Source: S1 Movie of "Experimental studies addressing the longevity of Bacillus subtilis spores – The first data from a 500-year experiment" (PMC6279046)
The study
The authors dry Bacillus subtilis spores (strain 168, trpC2), seal them in glass vials, and test their viability at set times over a planned 500 years. They also test the starting spores against radiation, heat and hydrogen peroxide, and store other spores under different conditions.

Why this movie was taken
It checks individual spores from the baseline (starting) vials. Spores were resuspended in water, dried onto a thin plastic-bottomed dish and covered with 1.5% LB-agar, a nutrient layer, 1–2 min before imaging began. One field is filmed at 37°C by phase contrast with a colour camera; there is no fluorescent marker. In phase contrast, typical dormant spores have a bright core and a dark ring-like boundary; the sample also contains grey or black spores without this look. The stated interval is 5 s; the printed clock runs from 0.0 to 120.0 min. Scale bar 5 µm.

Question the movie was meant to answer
What does each spore do after nutrient agar is added, when, and do all spores behave alike?

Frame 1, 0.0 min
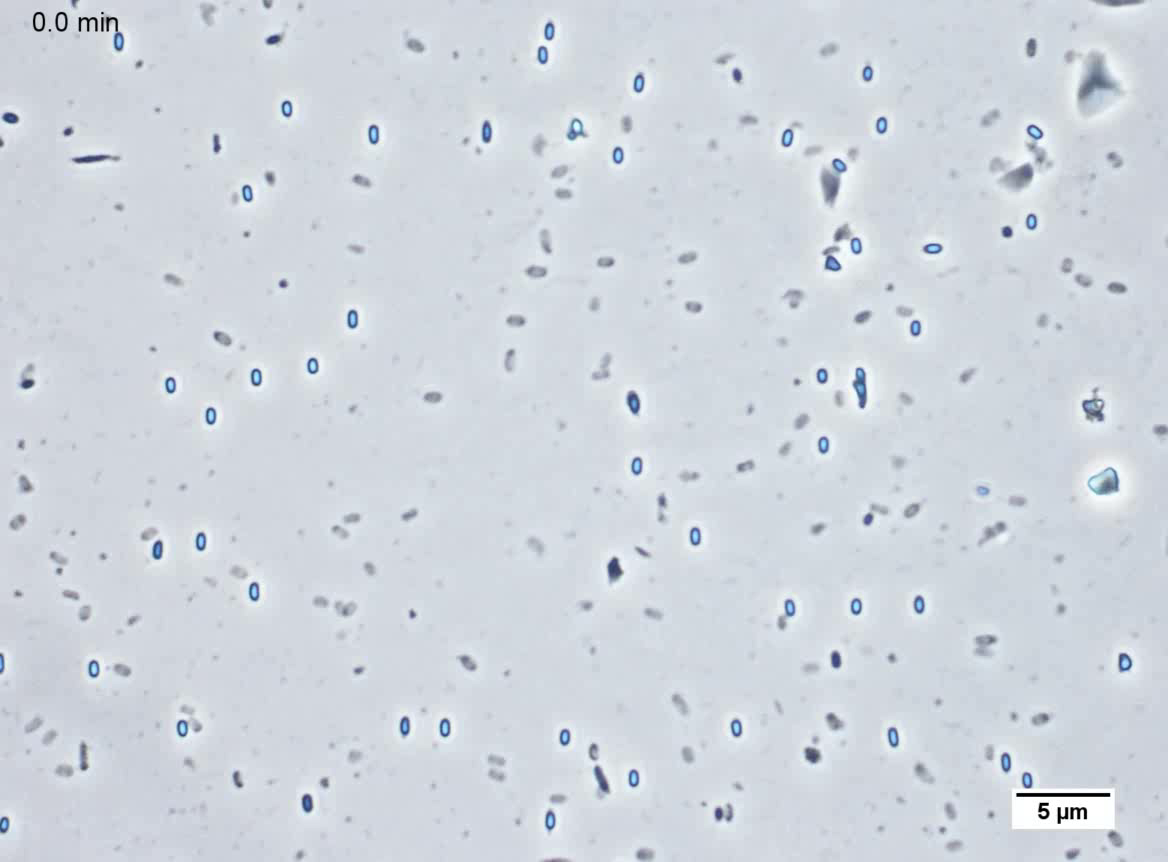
Dormant *Bacillus subtilis* spores have just met food, and most of those with typical structure still look dormant. From other work, each holds a dehydrated core packed with calcium-dipicolinic acid (Ca-DPA), wrapped in an inner membrane, a peptidoglycan cortex and a protein coat. The dry core keeps metabolism silent and refracts strongly. Nutrients such as the L-alanine in LB cross the coat and bind germinant receptors in the inner membrane. Ions and Ca-DPA then leave, enzymes digest the cortex, and water swells the core, so the spore turns phase-dark. Outgrowth follows: metabolism restarts, and the cell sheds its coat, elongates and divides; LB also supplies the tryptophan that this trpC2 strain cannot make. The movie asks when each spore takes these steps, and whether all do.

Now, roughly fifty spores, mostly lying singly, keep bright cores inside dark boundaries, so their cores are still dry and Ca-DPA-rich. Among them lie many pale grey, spore-sized bodies and a few uniformly dark ones. The grey ones are probably dead or emptied spores that lost their core contents earlier; some dark ones could have germinated in the 1–2 min before filming. One frame cannot separate these; later growth would. No cell is clearly outgrowing yet, and brightness alone does not prove viability.

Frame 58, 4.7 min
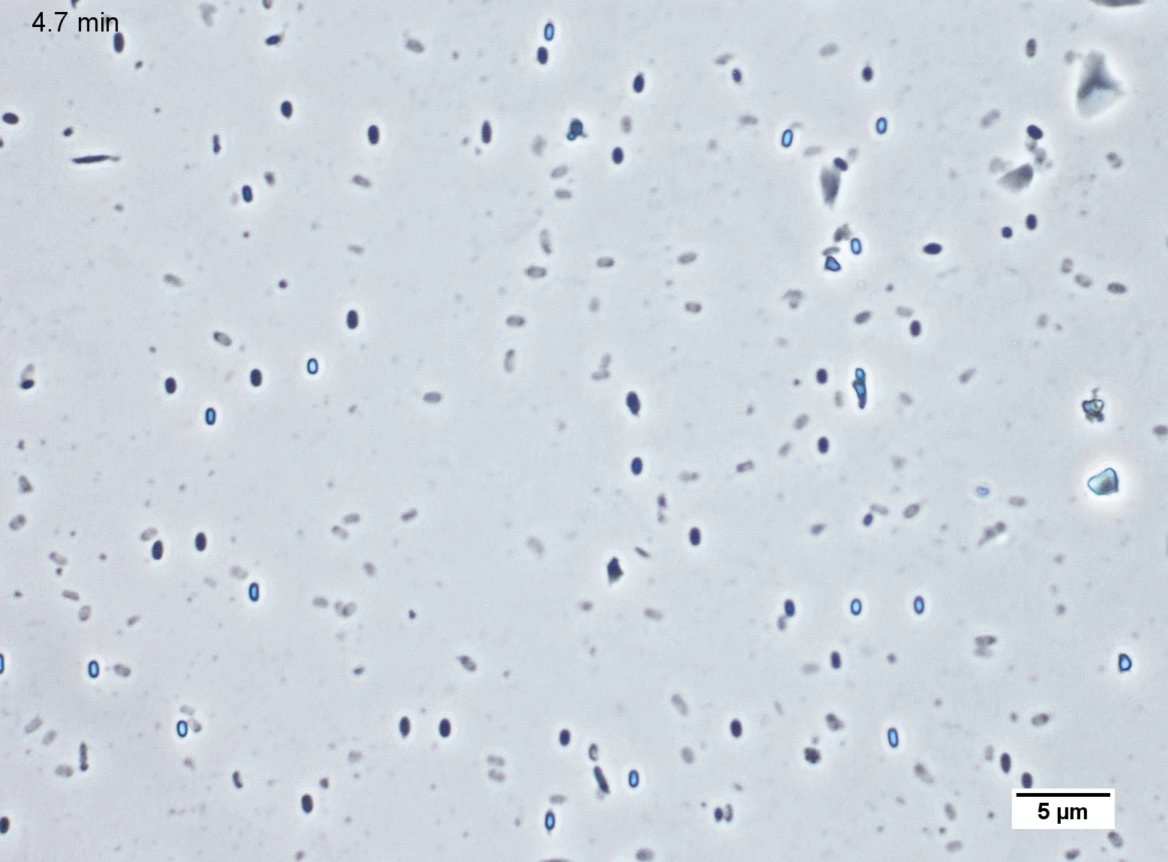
Most typical spores are germinating: about two-thirds of those with bright cores have turned phase-dark within 4.7 min. Their cores have lost Ca-DPA and taken up water, so they no longer refract strongly. The first are dark within a minute and others follow throughout the interval. A spore that has begun usually finishes within one to two minutes, so most of the spread comes from the lag beforehand.

Close neighbours on the same agar can differ, with one dark and the other still bright, so nutrient supply alone is an unlikely cause. In other studies, the lag depends largely on germinant receptor number; SpoVA channels then release Ca-DPA, and CwlJ and SleB digest the cortex. Variation in receptors probably sets the timing here too.

About fifteen spores remain bright, either slower or unresponsive. A few partly dark at the start have finished darkening, so germination had begun before filming. The grey bodies do not change, consistent with emptied or dead spores. No cell elongates, so outgrowth is not yet visible.

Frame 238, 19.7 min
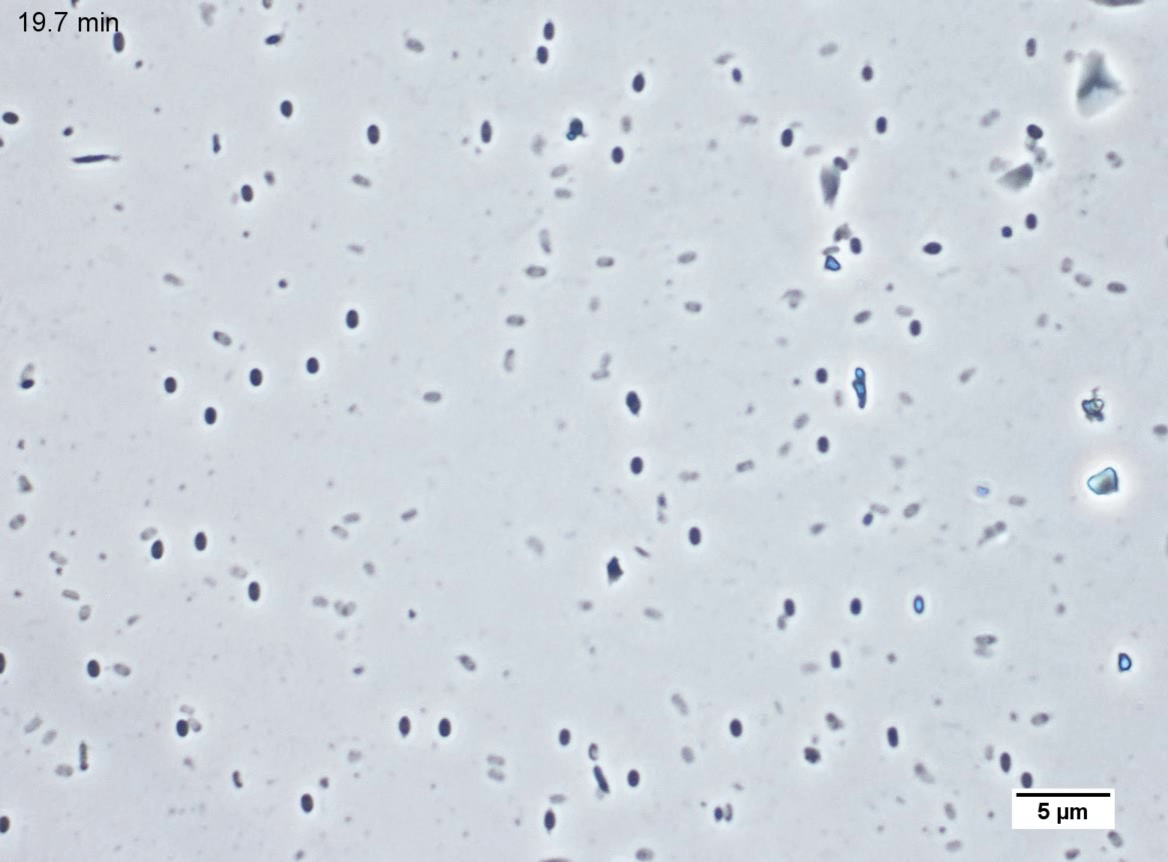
The slow spores are now germinating: all but one of the roughly fifteen typical spores still bright at 4.7 min have lost their refractile cores. They were late rather than unresponsive. About eleven darken by 8 min, three more between 13 and 15 min, and none after that, so the population has a long tail.

Most laggards stay almost fully bright through their wait, then darken over two to three minutes. Their delay therefore lies mainly before rapid Ca-DPA release and cortex breakdown, probably in reaching commitment; in other work, superdormant spores contain less of some germinant receptor proteins [PMC3994143]. One differs. The spore next to the last bright one dims gradually from about 6 min, losing about a third of its contrast before its core drops quickly at 15 min. Other single-spore studies see such a slope as slow Ca-DPA leakage between commitment and rapid release [PMC6279783], so this spore may have committed early and then stalled.

Spores dark for 15 min or more still have not clearly elongated. In other work, this "ripening" period is when the rehydrated core restarts ATP production and protein synthesis and degrades its DNA-protecting proteins; here the chemistry is unseen. The grey bodies remain inert, strengthening the view that they are dead or emptied.

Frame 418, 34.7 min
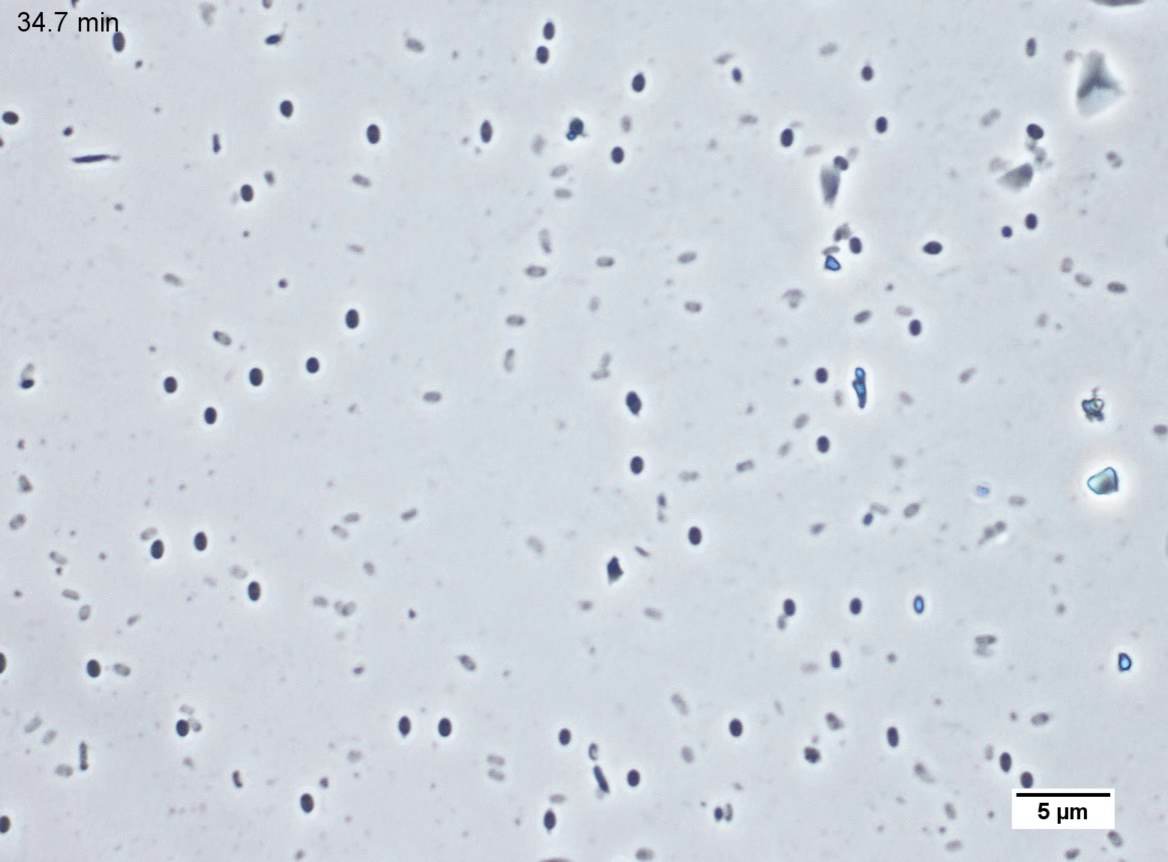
The germinated spores are still in ripening, the preparation between rehydration and growth. Most have been phase-dark for half an hour, yet none has clearly elongated or divided. They are becoming plumper: the typical dark spore is nearly a tenth wider than at 19.7 min and only about 5% longer, with no abrupt step. This is probably continued swelling of a core freed from its cortex, before the cell breaks its coat. The undarkened spore does not swell, so the change belongs to germinated cells.

Darkening took one to two minutes for most spores, so preparing to grow is far slower than germinating. That fits other work: germination runs on enzymes and channels already stored in the spore, whereas outgrowth needs new ATP, RNA, protein and membrane. Those steps are not visible here.

The one remaining bright spore keeps a refractile core while its neighbour, also on agar, is dark. Its core has been dimming very slowly since the start, with no sudden drop. That suggests slow Ca-DPA leakage, so it may have committed to germinate but not reached rapid release, rather than lying wholly unresponsive. The grey bodies stay inert. Darkening shows only germination; growth has yet to show which spores are viable.

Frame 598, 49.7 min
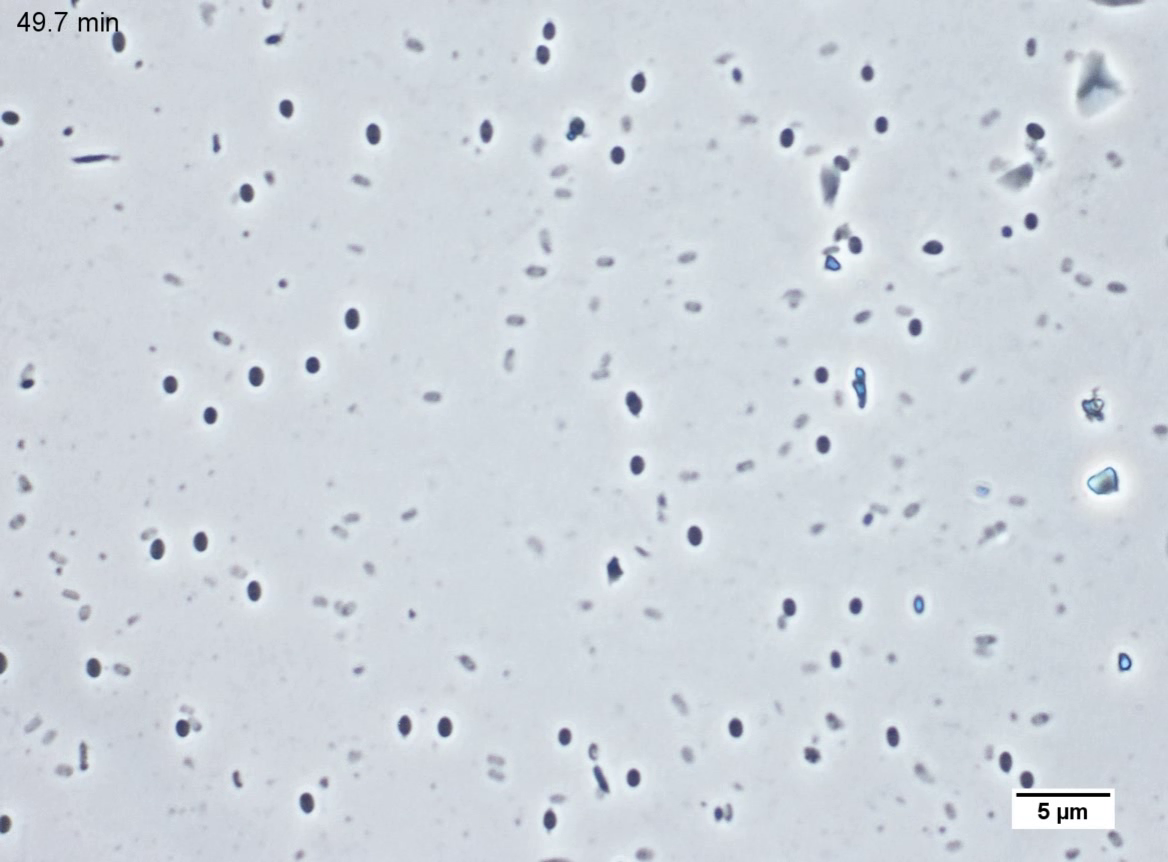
The germinated spores are still preparing for growth: none has clearly elongated, shed its coat or divided, although most rehydrated more than 45 min ago. They keep swelling, with the typical spore about 7% wider and 7% longer than at 34.7 min. The change is gradual, as expected if the core expands, perhaps with early synthesis, inside a coat that has not yet opened. In other work, spores lengthen slowly before the cell emerges from its coat [PMC6279783].

The lag in germination is starting to show. Spores that darkened within about 4 min have enlarged by roughly a fifth since 20 min, whereas those that darkened after 5 min have enlarged by only about a tenth. Ripening therefore seems to run partly from each spore's own germination. In other work it also depends on the spore's stores and on how quickly protein synthesis restarts, so they may not begin elongating in exactly the order they darkened.

The last bright spore still has a refractile core after nearly 50 min on agar, which makes an ordinary short delay less likely. Its slow dimming continues, consistent with slow leakage of Ca-DPA. The grey bodies remain unchanged.

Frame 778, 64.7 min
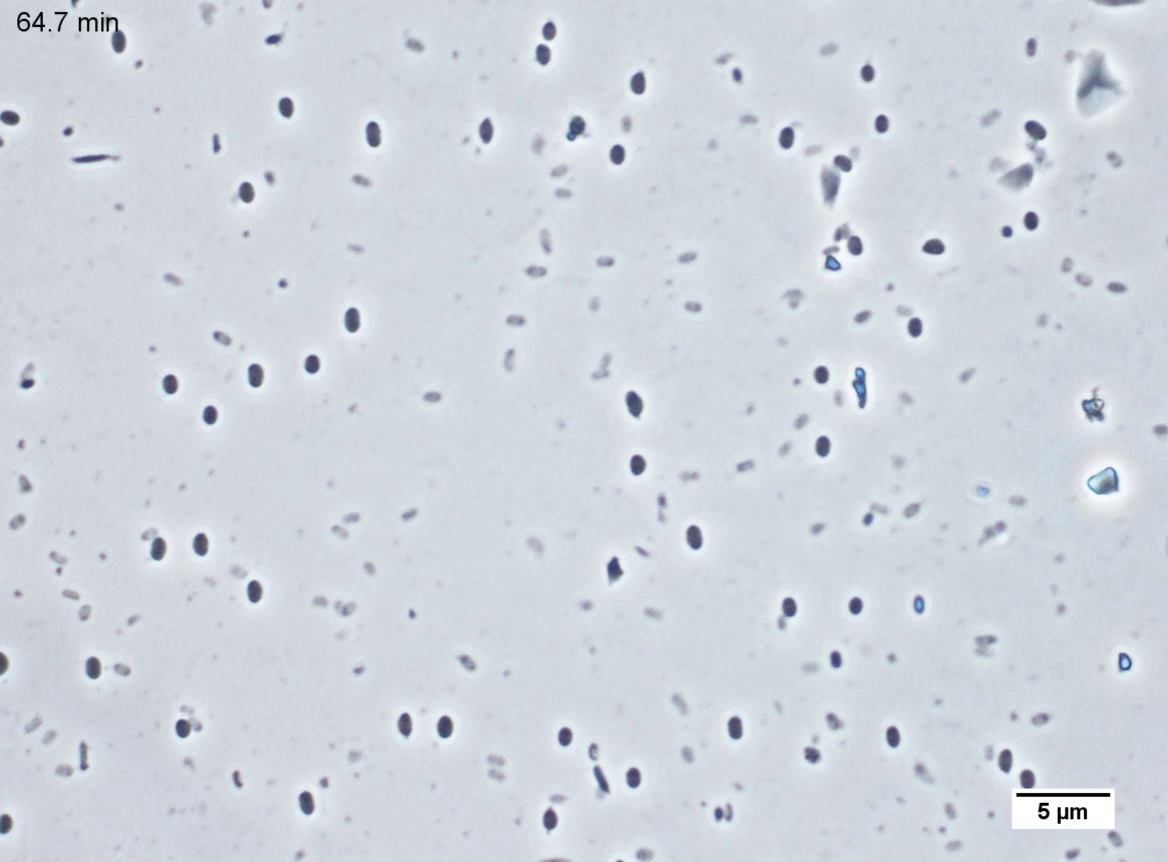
The first germinated spores are probably moving from ripening into early outgrowth. The leaders, including some in the loose group lying among grey bodies, have become about a fifth longer and more blunt-ended since 49.7 min but only a few per cent wider, while others remain compact ovals. The lengthening is gradual, about a quarter of a micrometre at most, but because it runs mainly along the long axis it suits the start of cylindrical wall growth better than the broader swelling seen earlier.

In other work, outgrowing cells build new membrane and peptidoglycan, and elongation machinery organised by MreB-family proteins shapes them into rods. That synthesis is probably starting here, stretching or opening the coat from within, though no coat is visibly shed and no cell has divided.

The unevenness suggests that spores leave ripening at different times, just as they varied in germination lag. The last bright spore is still refractile but has faded by about a quarter of the contrast it would lose on darkening fully, without a sudden step, as slow Ca-DPA leakage would produce. The grey bodies show no growth.

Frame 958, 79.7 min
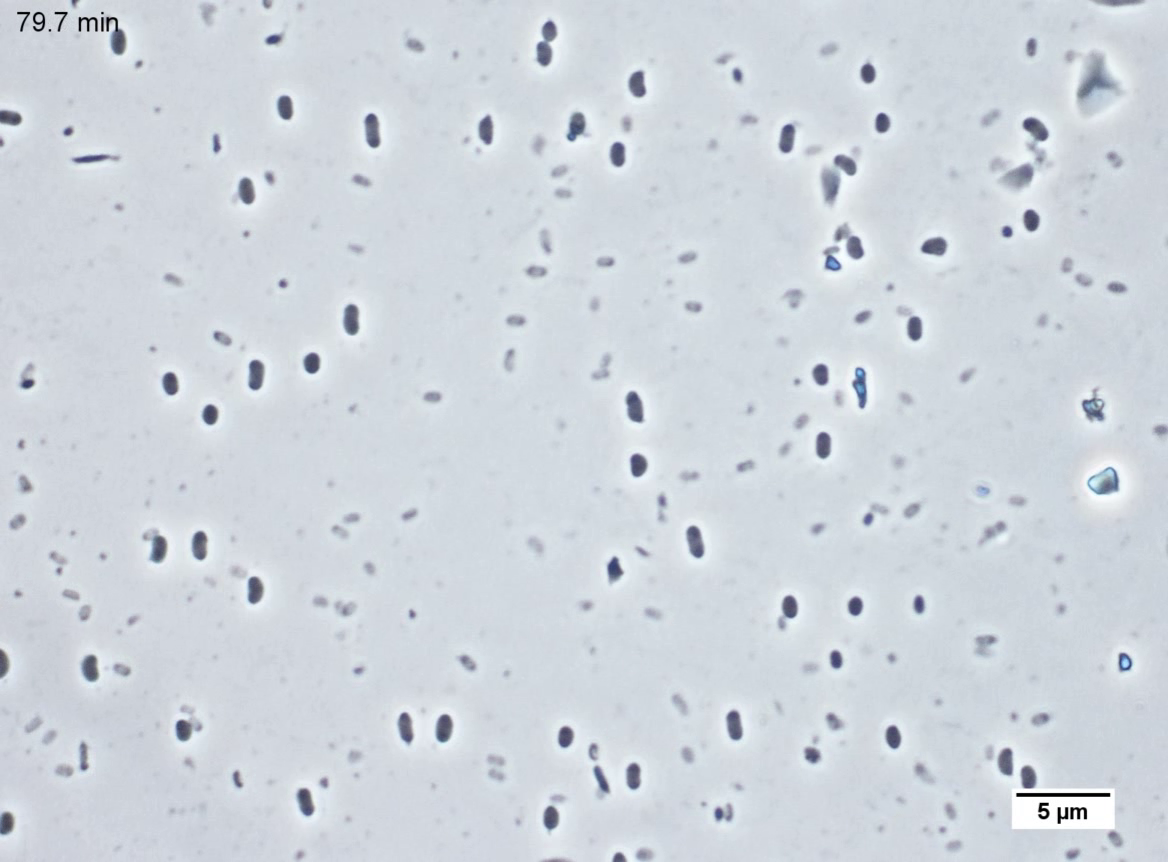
Outgrowth is now clear: many germinated spores are becoming short rods, the most advanced about a third longer than at 64.7 min but hardly wider. Growth along one axis means new wall is being built, so these spores are alive and supports the earlier reading of first elongation. Several rods have a faint waist or one-sided notch, and a few are bent. This is probably a coat that has split and still grips the cell, rather than a division septum, which would be early at this length. Others remain compact ovals, so ripening time varies widely.

The last bright spore has germinated after more than an hour on agar, so it was extremely slow rather than unable. After its long, gradual fade, its core drops sharply between about 65.5 and 68.5 min. That three-minute drop is close to the other late germinators and only somewhat slower than the early ones, so once rapid Ca-DPA release began it ran almost normally. The hour-long delay lay before it, during the slow leakage. The spore stays small. The grey bodies show no growth.

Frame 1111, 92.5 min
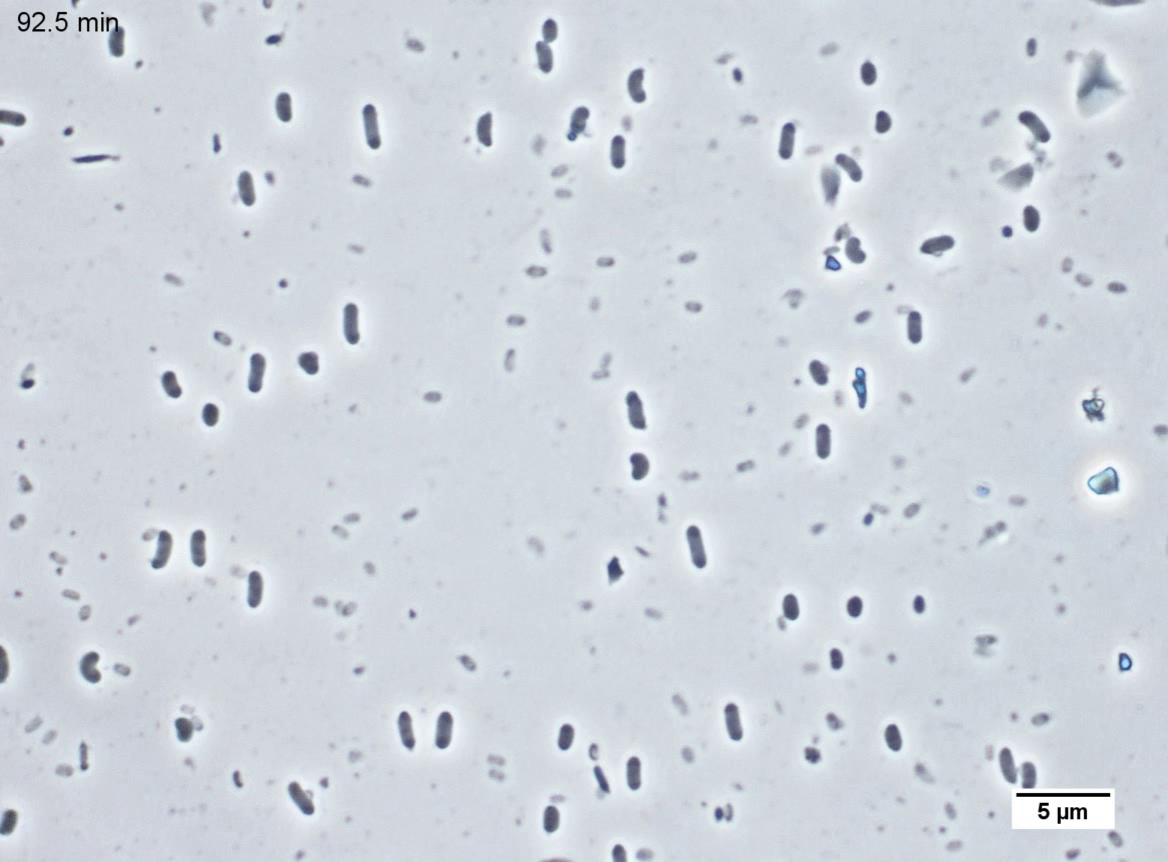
The outgrowing cells are lengthening steadily as rods. The leaders have gained roughly a quarter to a third in length over 13 min with little widening, so wall synthesis stays directed along the long axis. Several waists seen earlier have smoothed out as the rods grew, which favours a constricting coat over a septum. No division is visible.

Some cells bend as they grow, deepening from beans into crescents or a near C. The opened coat is probably still gripping the ends or one flank, so the cell bows out through the gap while the held side lags. Uneven wall growth could contribute, and the coat itself cannot be resolved here.

Other spores are only now joining: one compact oval keeps its shape until late in the interval, then becomes lopsided, probably as the cell pushes through its coat. A few dark ovals have hardly elongated, but most of these have enlarged by roughly a sixth, so they are ripening slowly rather than standing still. The last spore to germinate has only begun to widen. The grey bodies remain inert.

